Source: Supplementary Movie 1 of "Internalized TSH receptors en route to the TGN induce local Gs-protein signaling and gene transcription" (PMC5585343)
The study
The authors use live imaging of primary mouse thyroid cells to ask where thyroid stimulating hormone (TSH) and its receptor go after the cell takes them up, and whether the receptor can signal from inside the cell.

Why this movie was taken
It is part of the basic description of where the hormone travels in the cell. A thyroid cell with its own (endogenous) TSH receptors was transfected with ST-RFP, a marker of the trans-Golgi network (TGN), and given fluorescent TSH (TSH-647) for 10 min. The ligand was then washed out, and the movie starts after that. TSH-647 reports the hormone and, through it, hormone-receptor complexes. The colours are not stated for this movie; magenta is probably TSH and green probably ST-RFP, as TSH is magenta in the paper's other movies. White or pale pixels are where both signals overlap. Single panel, inclined-sheet (HILO) illumination, 37 °C, stated interval 5 s per frame, 120 frames. No clock or scale bar.

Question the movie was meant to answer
Where is the labelled hormone relative to the TGN marker after washout, and does this change over time?

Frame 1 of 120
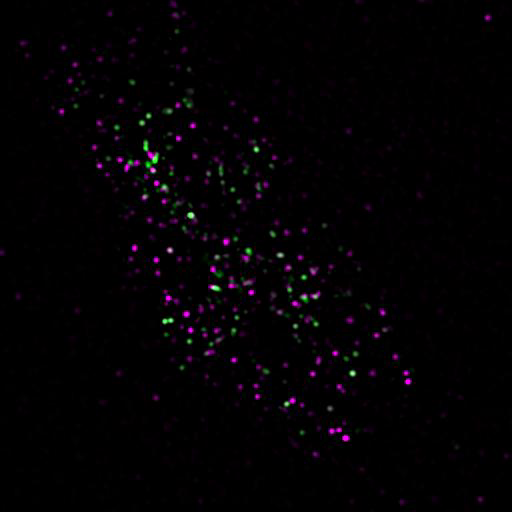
A thyroid follicular cell reads TSH through its receptor, a Gs-coupled receptor that raises cAMP and, through PKA, drives hormone production and thyroid gene expression. Bound receptors are also internalised with their hormone into endosomes, from which cargo can be recycled, sent to lysosomes or carried backward to the trans-Golgi network (TGN). Here the cell's own receptors have had 10 min to take up TSH-647, and washout leaves a cohort of hormone to follow against ST-RFP, a sialyltransferase-based TGN marker. The question is whether that cohort reaches TGN membranes, where receptors might signal near the nucleus.

Assuming the paper's usual channel assignment, the cell has already packaged much of its TSH: discrete puncta fill the cell body, probably mostly endosomes, although some could still be at the surface. The TGN marker lies in scattered spots and short tubules rather than one compact ribbon, perhaps because the thin illuminated layer catches only parts of the Golgi and its carriers. Most TSH puncta are separate from ST-RFP, but several abut it and a minority overlap, so some hormone may already be in TGN-marked membranes. One frame cannot distinguish delivery from chance proximity below the resolution limit; shared movement would be stronger evidence.

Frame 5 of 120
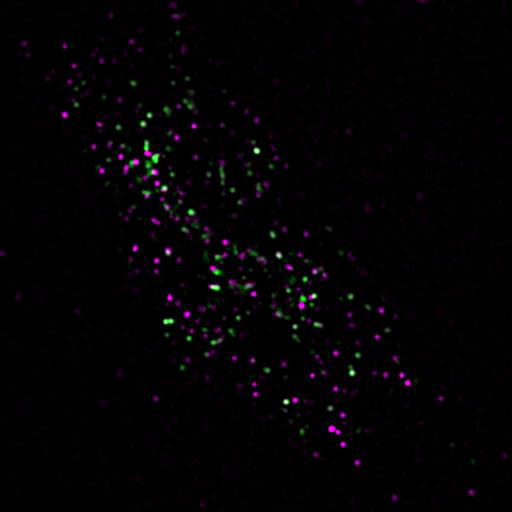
Over these 20 s, the cell keeps most TSH carriers apart from TGN-marked membranes while they move short distances, with no clear cell-wide shift toward ST-RFP. Near one end of the cell, a cluster of bright TSH puncta repeatedly rearranges between 5 s samples, probably endosomes making short motor-driven runs, although identities become uncertain where they cross. Many ST-RFP elements barely move, as expected of anchored Golgi membrane, but one spot in the cell centre becomes elongated and dim, perhaps a tubule stretching or leaving the illuminated layer.

Contacts differ in duration. One TSH punctum moves against an ST-RFP spot and stays there for about 10 s, still resolvable beside it, whereas another adjacent pair separates slightly. An elongated ST-RFP structure keeps its overlapping signal throughout, making a passing encounter less likely there. This fits hormone held in or docked to TGN membrane, but does not show fusion or delivery.

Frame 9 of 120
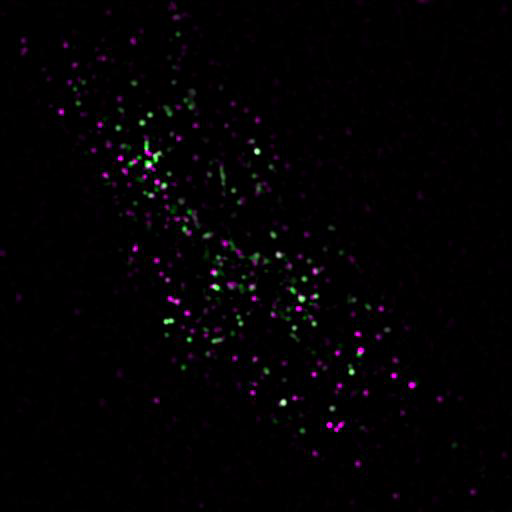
The cell keeps TSH carriers in rapid, short-range traffic around much steadier TGN-marked membranes, and some now make new contacts. Near one end of the cell, a TSH punctum arrives at a nearly stationary ST-RFP spot only in the last 5 s. It probably came from a carrier that had been approaching in steps, which fits motor-driven transport. The signals remain partly separable, so this is an encounter rather than delivery.

A spot carrying both signals at the cell's side is replaced within 5 s by a streak farther along, then by a dimmer spot that stays put. One carrier may have run and stopped with both markers, but its identity is uncertain. At the tip of the cell, three TSH puncta gather and stay together for about 10 s without visibly merging.

The elongated overlap noted earlier now resolves into TSH at one end and ST-RFP at the other, favouring a docked or adjoining compartment over uniformly mixed membrane. Most TSH still lies outside the TGN marker.

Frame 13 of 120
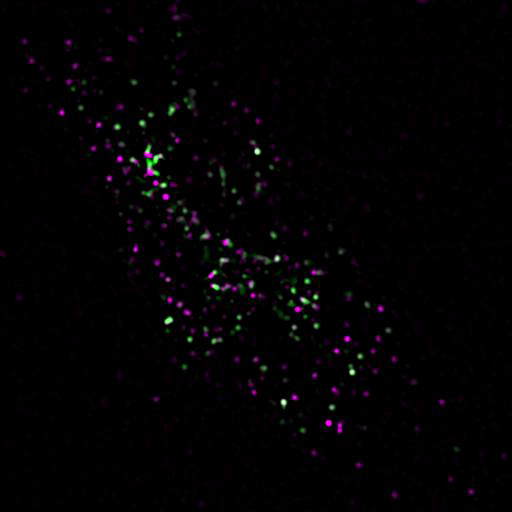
The cell's TSH carriers keep touching and leaving TGN-marked membranes, so contact at this stage often fails to become lasting association. The TSH punctum that had just reached a steady ST-RFP spot was gone from it 5 s later, while the spot stayed put. That favours a passing encounter over docking or delivery. Toward the opposite end of the cell, by contrast, TSH puncta remain against a bright ST-RFP cluster while it changes from compact spots into a branched shape. Longer tethering is possible there, though crowding could give the same picture.

The TGN-marked membrane is also remodelling. In the cell centre, a pale strand carrying both signals appears in the last 5 s and reaches toward a bright, stationary double-labelled spot, perhaps a tubule extending or entering the illuminated layer. Two bright TSH puncta near the cell's far edge hold position, then vanish from there within 5 s, probably by a fast run or by leaving focus. Despite the turnover of single contacts, the population has begun to shift: the share of TSH puncta carrying ST-RFP has risen from about 35% to 45% in this first minute.

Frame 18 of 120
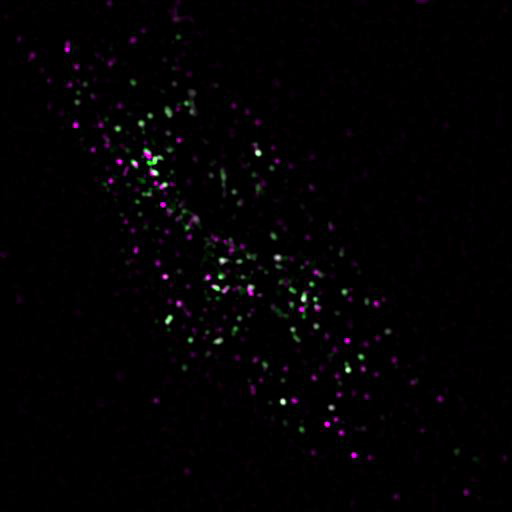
The cell's hormone now associates more closely with its main TGN-marked cluster, although most TSH carriers remain outside ST-RFP membrane. The branched cluster breaks into compact spots, and over the last 10 s pale double-labelled spots appear where the two signals had mostly sat side by side. TSH carriers may have docked on or entered this membrane. Since the Golgi elements are rearranging too, stacking within a crowded region remains possible.

Contact time still varies elsewhere. In the cell centre, one TSH punctum leaves its ST-RFP neighbour, while another stays against a TGN element for about 25 s even as that element reorients, as tethering would predict. The pale strand seen earlier was gone 5 s later, leaving its bright double-labelled spot in place, so it was a brief tubule or passing carrier rather than a lasting connection. Near the cell's edge, a TSH punctum barely moves, jumps within 5 s, then stops, probably a motor-driven run between pauses.

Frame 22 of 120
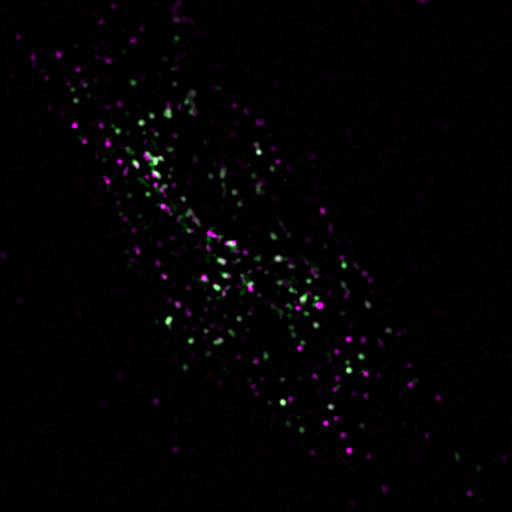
TSH carriers now converge on TGN-marked membrane in the cell centre. Faint, scattered TSH puncta there line up as a brighter row within 5 s, then condense into an elongated body touching ST-RFP. By the end, this body has a pale double-labelled core with TSH still distinct at its ends. Clustering followed by growing overlap is what docking or early fusion would produce, but carriers rising into the illuminated layer could also explain the brightening. A second TSH group gathers beside it over the last 10 s.

Nearby, two TSH puncta are replaced within 5 s by one brighter punctum, which then barely moves for 10 s beside ST-RFP without overlapping it. This may be endosomes fusing or clustering before any transfer to the TGN. The main TGN cluster keeps its double-labelled spots, so that association outlasts a passing encounter, yet most TSH elsewhere remains separate.

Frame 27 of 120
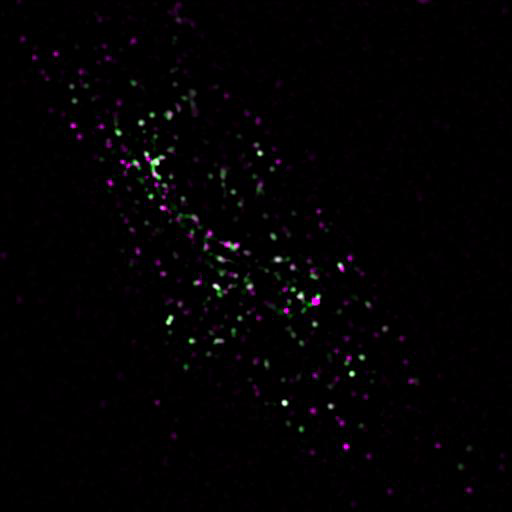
The cell is now holding some TSH carriers against TGN-marked membrane for tens of seconds, but that contact does not progress steadily to mixing. The elongated central body changes shape in every 5 s sample, and its pale double-labelled core gives way to TSH puncta lined up beside ST-RFP. That weakens the early-fusion reading of the last note: stacked, shifting carriers explain the overlap as well.

Docking looks firmer elsewhere. Toward the cell's side, an ST-RFP spot gains TSH signal within 5 s, and the two then stay paired for about 20 s, still partly separable. The bright, merged-looking TSH punctum creeps along its ST-RFP neighbour and remains attached, as tethering would predict. In contrast, another bright TSH punctum farther out holds still for 15 s, then leaves within 5 s.

The main TGN cluster joins from compact spots back into a branched form with TSH along it, so this membrane probably remodels reversibly while keeping its hormone. Most TSH elsewhere stays separate.

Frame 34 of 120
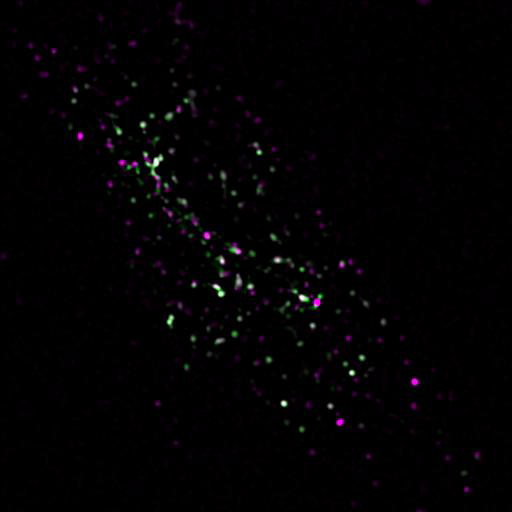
TSH carriers are now meeting each other as well as the TGN. Toward one end of the cell, a bright TSH punctum holds still, then moves inward over about 15 s, probably by a motor-driven run. It slows beside a dimmer TSH spot, and by the last two samples the two are no longer separate. Neither carries clear ST-RFP, so this fits endosomes clustering or fusing rather than TGN delivery.

At the TGN, the docked side pair becomes superimposed. TSH and ST-RFP sit side by side for about 15 s, then coincide within 5 s as a second TSH punctum comes alongside, and both signals dim. Shared membrane or tighter stacking could do this; ST-RFP ends at about half its earlier brightness, so some TGN membrane may have left or dropped out of focus. The large TSH punctum stays against its ST-RFP neighbour for another 35 s, still unmixed. In the cell centre, a pale double-labelled body forms and lasts at least 25 s, a possible shared compartment.

The main TGN cluster keeps its branched form and TSH contacts. Across the cell, slightly more than half of the TSH puncta now carry ST-RFP, concentrated around that cluster and the centre; farther out, most remain separate.

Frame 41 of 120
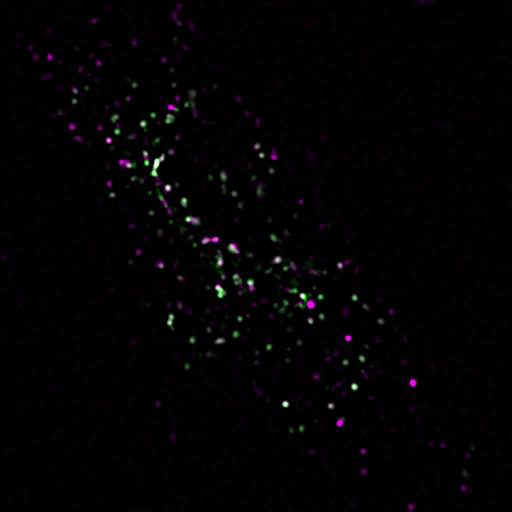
The cell's clearest link between hormone and TGN membrane now comes from structures carrying both signals, which already include about three-fifths of the TSH puncta. Just below the main TGN cluster, a double-labelled spot appears within 10 s and stays nearly still for the remaining 25 s, outlasting the passing contacts seen earlier. Toward the opposite end, another double-labelled spot creeps farther out while neighbouring ST-RFP spots hardly move. Shared movement suggests a carrier with both markers or two tethered compartments, provided the pale signal is true overlap.

Contact need not lead to mixing. The large TSH punctum remains beside its ST-RFP neighbour for another 35 s, still distinct. A smaller TSH punctum approaches it midway and soon cannot be resolved, probably by clustering or fusing with it.

TSH carriers also rearrange: a single bright punctum in the cell centre becomes a side-by-side pair, through splitting or a new arrival. Below the main cluster, TSH and ST-RFP briefly line up along a thin strand, perhaps sharing a microtubule track.

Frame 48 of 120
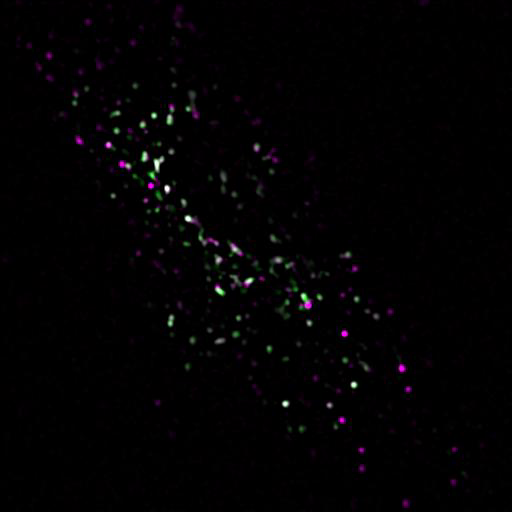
The cell now sends one TSH carrier past its main TGN-marked cluster without visibly delivering cargo. A bright TSH punctum appears to step around the cluster's outer side for about 30 s, ending below it. It stays mostly TSH alone, so proximity to the Golgi does not commit a carrier to docking. The double-labelled spot below that cluster, by contrast, persists for another 35 s, strengthening the case for a stable shared or tethered compartment.

In the cell centre, pale bodies with TSH ends lengthen, and a thin ST-RFP strand appears between two of them in the last 10 s. Tubules could connect these membranes, or separate carriers could be sharing a track. The large TSH punctum still touches its ST-RFP neighbour without merging.

Farther out, a bright TSH punctum creeps inward while a dimmer one appears behind it and separates, by endosome fission or a new arrival. About two-thirds of TSH puncta now carry ST-RFP, and those still without it lie mostly away from the Golgi region.

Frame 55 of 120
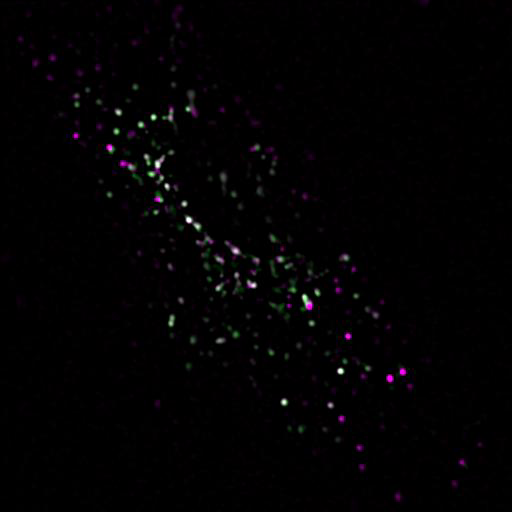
The cell now moves TSH and ST-RFP together in more than one place, stronger evidence of a physical link than contact alone. Toward the cell's lower end, a compact double-labelled spot holds still for about 15 s, shifts inward within the next 10 s, then stops with its signals still superimposed. A motor-driven run by an endosome or TGN-derived carrier holding both markers would look like this. Its TSH signal has grown relative to ST-RFP since the start, which argues against an autofluorescent granule. At the main cluster, a small double-labelled piece separates from the lower tip after about 20 s and moves toward the long-lived spot below, perhaps a fragment of TGN membrane carrying hormone.

The TSH carrier that had skirted the cluster is lost from view, but after about 20 s a TSH punctum lies against an ST-RFP element just below and stays there; this may be the same carrier docking. The large TSH punctum stays attached to its paler ST-RFP neighbour for another 35 s, with TSH concentrated at one end.

Farther out, a second bright TSH punctum appears beside a steady one within 10 s. The original does not visibly dim, which favours arrival over an even split. TSH puncta without ST-RFP are now a minority.

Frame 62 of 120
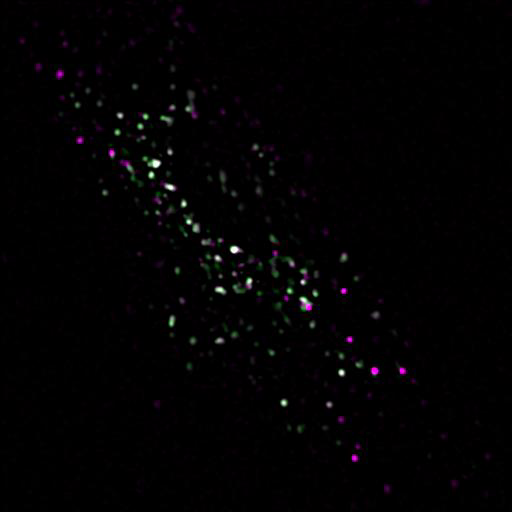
The cell draws one mixed TSH/TGN structure into a compact body, stronger evidence of shared membrane than side-by-side contact. In the cell centre, a pale structure with TSH ends rounds up within 10 s into a bright double-labelled spot, then barely moves for 25 s. TSH and ST-RFP signal there both roughly double as it forms, so membrane carrying both probably flowed in, by fusion or retraction of a shared tubule, though tight stacking or a rise into focus remains possible.

Below the main cluster, the double-labelled piece that had left it reaches the long-lived spot after about 15 s. The two become one elongated body, brighter in both signals, as fusion or close stacking would give. The association is not fixed, however: another double-labelled spot farther along dims by about a third. The main cluster itself condenses from its branched form into compact pale spots over the second half of the interval. The large TSH punctum stays tethered for another 35 s, still distinct at one end.

Farther out, the bright TSH pair separates: one holds still while the other, after about 20 s of little movement, steps inward mostly within 5 s, like a motor-driven run. Neither gains clear ST-RFP.

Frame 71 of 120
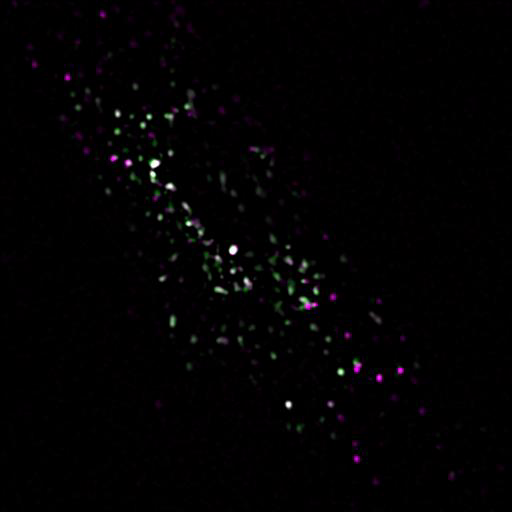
The cell finishes compacting its central TSH/TGN body: the trailing TSH end shrinks over about 35 s, leaving a round double-labelled spot that barely moves. Retraction of a shared tubule or absorption of docked hormone would do this, and the loss of a separate end favours shared membrane, though tight stacking is still possible.

A new contact forms quickly elsewhere. Toward the lower end, bright TSH puncta appear against an ST-RFP spot in the last 10 s, where none was visible before. They may have come by a fast run or risen into focus, and their signals remain separable, so this is an encounter. Nearer the centre, another TSH punctum steps inward during the first 15 s, then pauses and dims just short of the TGN-marked membrane.

The large tethered TSH punctum stays beside ST-RFP for another 45 s and ends with TSH extending sideways, probably by clustering with a new arrival. TSH puncta without ST-RFP are now scarce, roughly 30 of 140.

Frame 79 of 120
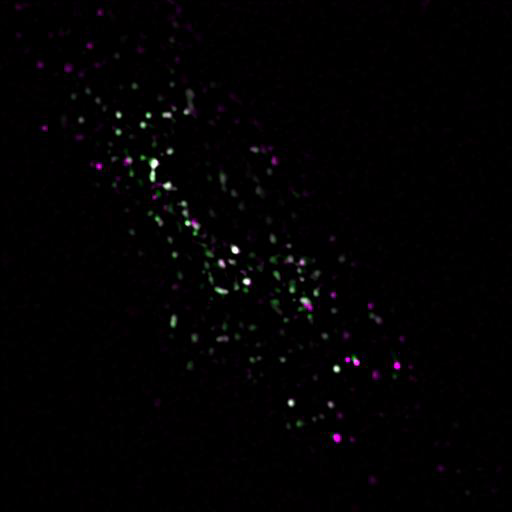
The cell compacts a second central TSH/TGN structure, so this remodelling is not unique to one carrier. An elongated pale body with TSH at its edge rounds up within about 20 s into a bright double-labelled spot, then barely moves. Tubule retraction or fusion fits, though tight stacking could look the same. The body that condensed earlier stays round and nearly still.

Docking elsewhere remains loose. Toward the lower end, a TSH punctum shifts around its ST-RFP neighbour, separates briefly, then lies close again, and a second TSH spot appears on that membrane in the last 15 s. Repeated contact suggests a weak tether or confinement on a shared track. At the large tethered punctum, the sideways TSH extension resolves into two puncta and then one within 15 s, supporting arrival and clustering without mixing into ST-RFP.

Farther out, a bright TSH punctum waits at least 15 s, then steps inward and brightens, probably a motor-driven run with TSH endosomes joining or a rise into focus. It gains no clear ST-RFP.

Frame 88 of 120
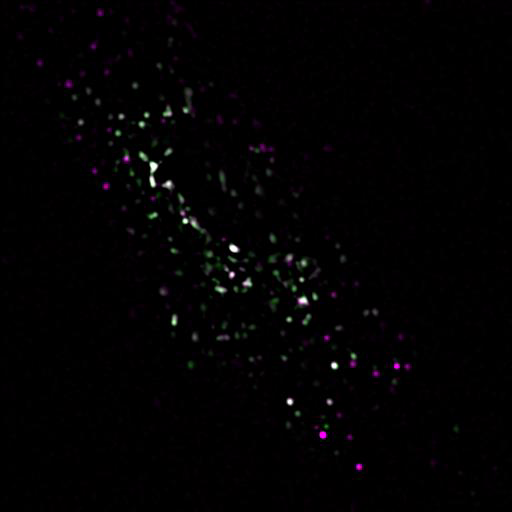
The cell now loosens one of its compacted TSH/TGN bodies, so rounding up is not an irreversible endpoint. In the cell centre, the second double-labelled body stays compact for much of the interval, then becomes irregular and dimmer over the last 5–10 s, as a TSH punctum that stepped inward settles nearby. Tubule outgrowth, separation of stacked carriers or a focus change could explain this. The first body remains bright and compact.

The main cluster regains its branched form, and a pale strand extends from its lower side, where TSH and ST-RFP had lain side by side; it could be a shared tubule or aligned carriers. At the large tethered punctum, overlap increases but TSH stays distinct at an edge.

Toward the lower end, one TSH punctum leaves its ST-RFP neighbour and travels inward over about 20 s, then slows without gaining the marker, confirming that contact as weak. Farther out, the bright TSH punctum holds for about 40 s, then jumps within 5 s, again suggesting a motor-driven run.

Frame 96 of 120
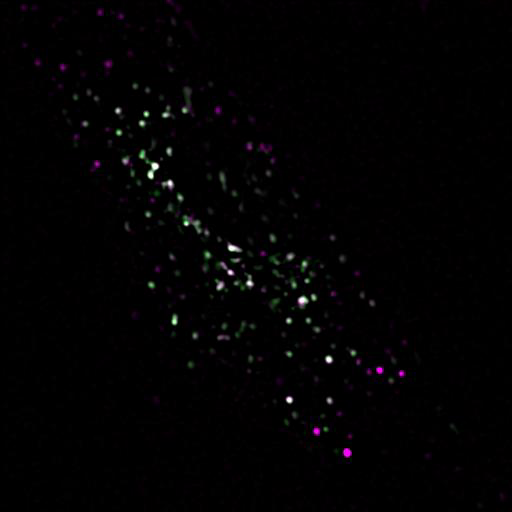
The cell again moves TSH and ST-RFP together. Toward the lower end, a double-labelled spot stays nearly still for about 25 s, then travels inward over the last 15 s with its signals superimposed. This could be a motor-driven carrier holding both markers, or two tightly tethered ones; two double-labelled spots nearby barely move, arguing against whole-cell drift.

The first central body, compact until now, grows a short extension midway through the interval, as a TSH punctum appears beside it and then dims. Tubule outgrowth or loosening of stacked carriers fits. The main cluster breaks back into compact spots, and the pale strand below it fragments, so it was not a lasting connection. The large tethered structure becomes rounder and more fully double-labelled, but keeps a TSH rim, so mixing remains unproven.

Farther out, TSH traffic stays separate from the TGN. The outermost bright punctum creeps inward, fastest midway, then slows and looks brighter, while a TSH pair rearranges and separates.

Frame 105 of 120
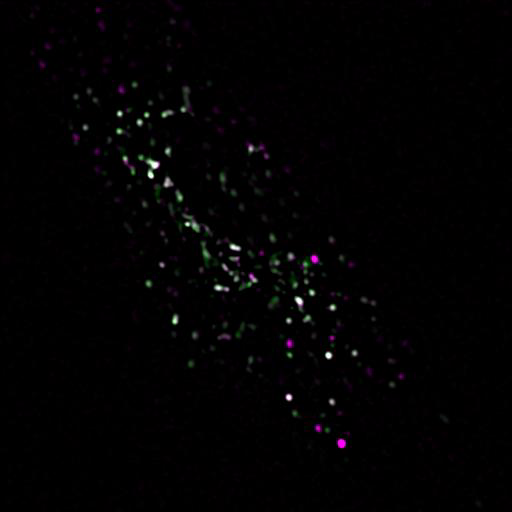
The cell moves bright TSH carriers inward, where some pause beside TGN-marked structures without mixing. In the lower part of the cell, a bright TSH punctum changes position over the first 15 s. Within the next 10 s, one such punctum lies against a stationary double-labelled spot and another appears beside ST-RFP in the central region. Either could be the same carrier; the other may have run in or risen into focus. The first waits about 10 s, then shifts to an ST-RFP spot farther along, as serial tethering or pausing on a shared track would predict. The central one stays put for 20 s, still separable.

Away from the main cluster, one member of a TSH group turns pale within 15 s and stays so for 30 s, so TGN-derived membrane may have joined or stacked on it. The large tethered structure elongates again with TSH at its lower end, so its earlier rounding was not stable mixing. The outermost TSH punctum holds for 30 s, then steps inward within 5 s without gaining clear ST-RFP.

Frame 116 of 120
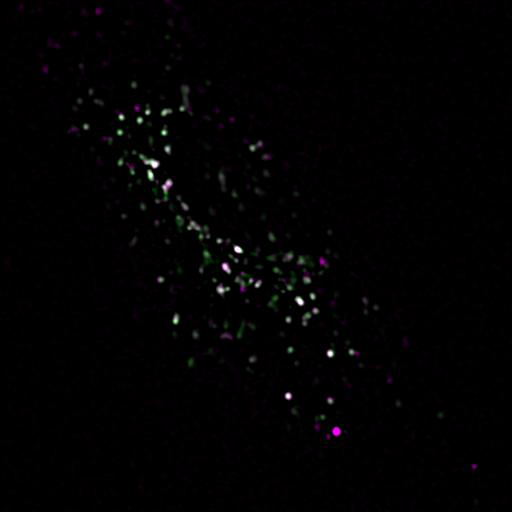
The cell brings one TSH carrier from a passing stop all the way to its central TGN-marked membranes. The punctum that had paused near an ST-RFP spot in the lower part of the cell leaves it, moves inward in steps over about 30 s and holds just short of the centre for about 15 s. In the last 10 s it moves in among ST-RFP membrane and dims. Motor-driven runs with pauses would produce this, but the dimming could reflect docking, partial fusion or a drop in focus, so delivery is not shown.

Nearby, a thin pale structure condenses over about 30 s into a compact, TSH-rich body that keeps its overlap for 25 s. The large tethered structure loses its clear TSH end, but its earlier reversals argue against calling this mixing.

Contacts also loosen: the bright central TSH punctum waits another 45 s beside ST-RFP, then shifts outward and dims within 10 s. The outermost punctum holds for 35 s, then steps inward, still without the marker.

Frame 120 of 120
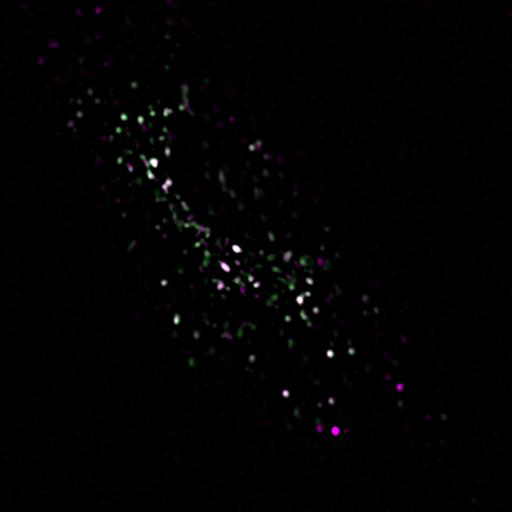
The cell ends the movie with two TSH populations: a few free carriers still travelling, and a majority of structures keeping hormone with TGN marker. Toward the lower end, a bright TSH punctum appears within 5 s, by a fast run or a rise into focus, then drifts only slightly for 15 s. A dimmer one farther out waits about 10 s, jumps inward within 5 s, then fades, as a motor-driven run leaving focus would. Neither gains clear ST-RFP.

Contacts stay reversible. One double-labelled spot loses its adjoining TSH within 10 s, while brighter ones persist. Pale bodies between the main cluster and centre become a thin, branched ST-RFP strand with TSH along it, probably remodelling tubules or aligned carriers.

Over these 10 min, individual contacts came and went, yet the population shifted steadily: the share of TSH puncta carrying ST-RFP rose from about a third to over four-fifths, and TSH-only puncta fell from about 120 to 14. TSH signal on ST-RFP membrane rose by about 60% in the first 5 min, then levelled off while free TSH kept falling. Hormone therefore accumulates in or on TGN-marked structures, where some receptors might signal, but this movie proves neither fusion nor receptor activity.

